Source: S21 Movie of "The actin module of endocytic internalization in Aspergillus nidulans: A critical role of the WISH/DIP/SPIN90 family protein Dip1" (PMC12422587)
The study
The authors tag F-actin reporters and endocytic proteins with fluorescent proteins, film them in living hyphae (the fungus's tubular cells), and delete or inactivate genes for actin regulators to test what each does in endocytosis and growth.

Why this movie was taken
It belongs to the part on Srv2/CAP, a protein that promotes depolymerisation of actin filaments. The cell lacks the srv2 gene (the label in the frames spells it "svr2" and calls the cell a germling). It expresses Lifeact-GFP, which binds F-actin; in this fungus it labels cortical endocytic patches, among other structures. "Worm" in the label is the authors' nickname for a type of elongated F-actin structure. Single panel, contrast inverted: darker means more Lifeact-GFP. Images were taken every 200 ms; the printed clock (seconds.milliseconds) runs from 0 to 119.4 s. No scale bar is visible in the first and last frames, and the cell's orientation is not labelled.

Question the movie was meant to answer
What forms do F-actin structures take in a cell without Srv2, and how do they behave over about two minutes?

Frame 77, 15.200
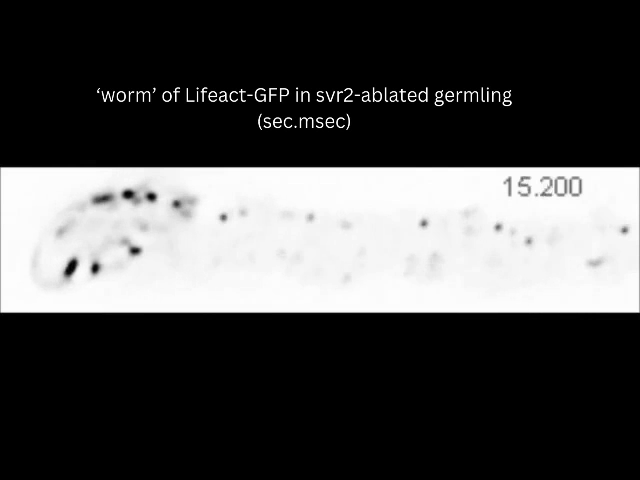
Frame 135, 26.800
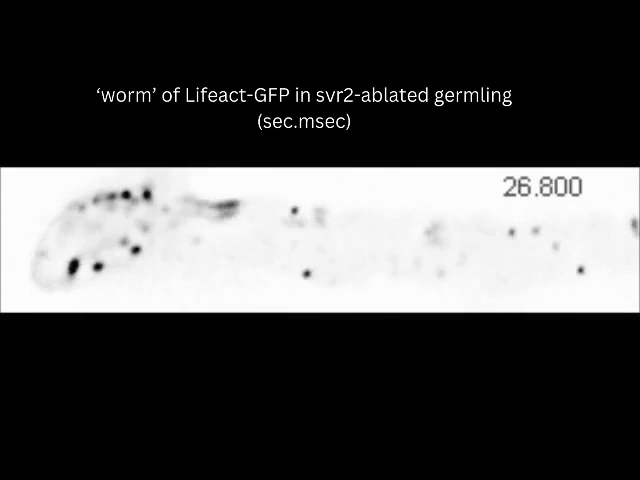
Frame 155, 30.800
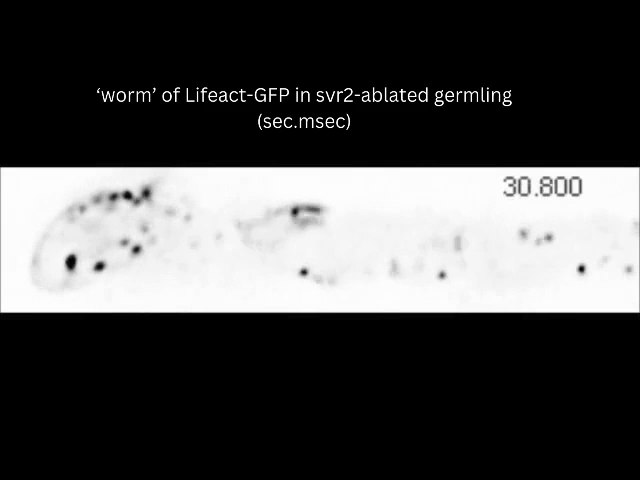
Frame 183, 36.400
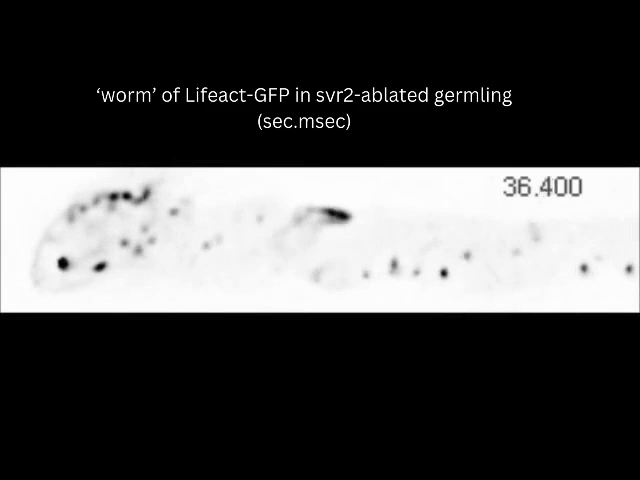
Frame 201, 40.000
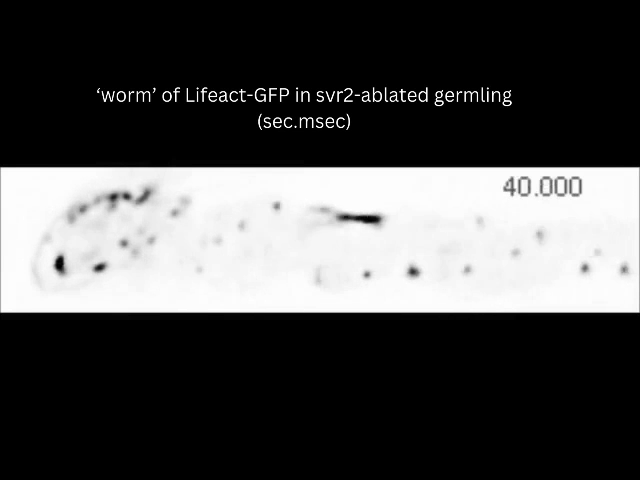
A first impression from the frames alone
Long-lived patches appear where a worm end touched or let go. Seen: the worm's inner end hooks onto a weak spot during the first 2 s, and a compact patch stands there from about 3 s to at least 71.6 s. Around 78-82 s the worm's other end lies against a faint cortical spot at the extreme tip. That spot survives the worm's collapse (83-86 s) and is strong until about 117 s. Both outlast most patches farther back, which last seconds. Inference: a bundle end may leave crosslinked filaments or nucleators at the cortex and so seed or stabilise a patch, linking formin-type bundles with Arp2/3-type patches. Alternatively, worms may simply dock at sites that are already stable. There are only two cases, and both spots were weakly present before contact was clear.

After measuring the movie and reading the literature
Long-lived actin patches: worm contact not shown causal
In one fungal cell lacking an actin-disassembly protein, an actin bundle's ends meet spots at the cell edge that last a long time, but at least six spots it was not seen to touch last as long and one clear touch left no lasting spot, so this movie does not show that contact makes spots last.

The test this idea needs, lifetimes of touched and untouched patches matched for position across many cells, could not be run: there is one cell, six touched sites, contact scored by eye, and no coat or Arp2/3 marker. What follows is therefore about this one srv2-null tip.

The two spots in the finding are real. The inner one is already present in the first frame, joined to the worm. It brightens at 2.2-2.8 s as the worm pulls away and stays until about 75 s. The tip spot emerges at 75-78 s under the worm's lower end. It is not a strong remnant: it falls from 148 to 85 when the worm collapses, then climbs to 227 over 28 s with no worm there.

The comparison with patches farther back misleads. Tracks above 30 s number 22 of 109 at this apex, 2 of 168 behind it and 7 of 193 in one wild-type apex. On a cortical kymograph, 10 of 33 ridges last at least 37 s; six of those were not seen touched, one is uncertain and three were touched or bordered by the worm. Contact is therefore not necessary for long life. Nor is it sufficient: at 43-46 s the worm's end presses on the tip cortex, a speck lingers a second or two, and the site fades. Of six touched sites, a patch was already visible at four, one is ambiguous and one was left bare.

Some measurements lean the other way. Twenty-three of the 33 ridges are short while touched sites are mostly long. That may be encounter bias, since durable patches are there longer to be met, but I did not test it. The inner spot brightens just as the worm releases. In S20 a dot appears where a worm's end lay and lasts 68 s, beyond its region's 90th percentile of 62.8 s; it was chosen by eye, and it is the only such case in four other movies examined.

The source paper reports srv2-null patch residence of 23.9 against 13.7 s, worms arising at patches and faint filaments that seem to nucleate neighbouring patches. Patch residence is unchanged when formin, and with it worms, is lost, but in cells that keep Srv2. Yeast disassembly mutants also lengthen patches.

My reading, about 70%, is that durable patches exist in this apex with or without contact, and worm ends arise from or meet them. Why they last, and whether an end can occasionally seed one, is untested.

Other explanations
1. A worm end seeds or stabilises a patch (~12%). For: A brightens at release; the S20 dot; touched sites mostly long. Against: 6 untouched ridges equally long; N left bare; B dipped after collapse and grew late; patch residence unchanged in sepA1 cells that lack worms (13.03 vs 13.05 s at 28 C, 7.7 vs 7.8 s at 37 C), though in an srv2+ background, so it does not settle the srv2-null case.
2. Active docking of worms on stable patches, beyond chance and origin (~12%). For: patches at 4 of 6 sites preceded contact; the worm returns to A at 63-71 s and bridges A and G at 51-60 s. Against: no null model; many patches are within reach.
3. Contact only apparent, from overlap in one plane or display saturation (~6%). For: saturated display, no depth information. Against: visible bending, joining and release over successive 200-ms frames.

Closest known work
Nearest: PMC12422587 (source, opened). Same: srv2-null long patch life, worms tied to patches, filaments proposed to nucleate neighbouring patches. Differs: no lifetime at worm-touch sites. Left as new: only the by-eye tally here (patch already visible at 4 of 6 touched sites, 1 ambiguous, 1 left bare) and static apical sites longer than the ~41 s plotted, in one cell. PMC5014199 (opened): yeast disassembly mutants lengthen patches, 24.8 s in wild type to 68.7 s in a quadruple mutant (not an srv2 single); no worms. PMC7707826 (abstract only): Dip1 seeds for Arp2/3 in fission yeast. PMC4860496 (abstract only): actin cables in A. nidulans. The fission-yeast severed-filament seeding proposal is cited in the source paper; searches 31 and 36 did not return the original.

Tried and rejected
Could not be run: contact-matched lifetimes (too few events, contacts scored by eye), two-colour coat or Arp2/3 marking, photoconversion, an srv2-null sepA1 cell. Particle tracking fragments crowded patches (1165 tracks, 277 of about 2 s or more), so a cortical kymograph and fixed ROIs were used as well. First B coordinate was 10 px off and was redone. S20 cortical kymograph missed the cortex and was discarded. The kymograph also passes ~10 px from B, so its 12.2-s ridge there is not used as B's lifetime. H is inconsistent: 17.4-s kymograph ridge but 51-s particle track; its last ROI is slightly off the patch and not used. S18 rejected as a worm-free control.

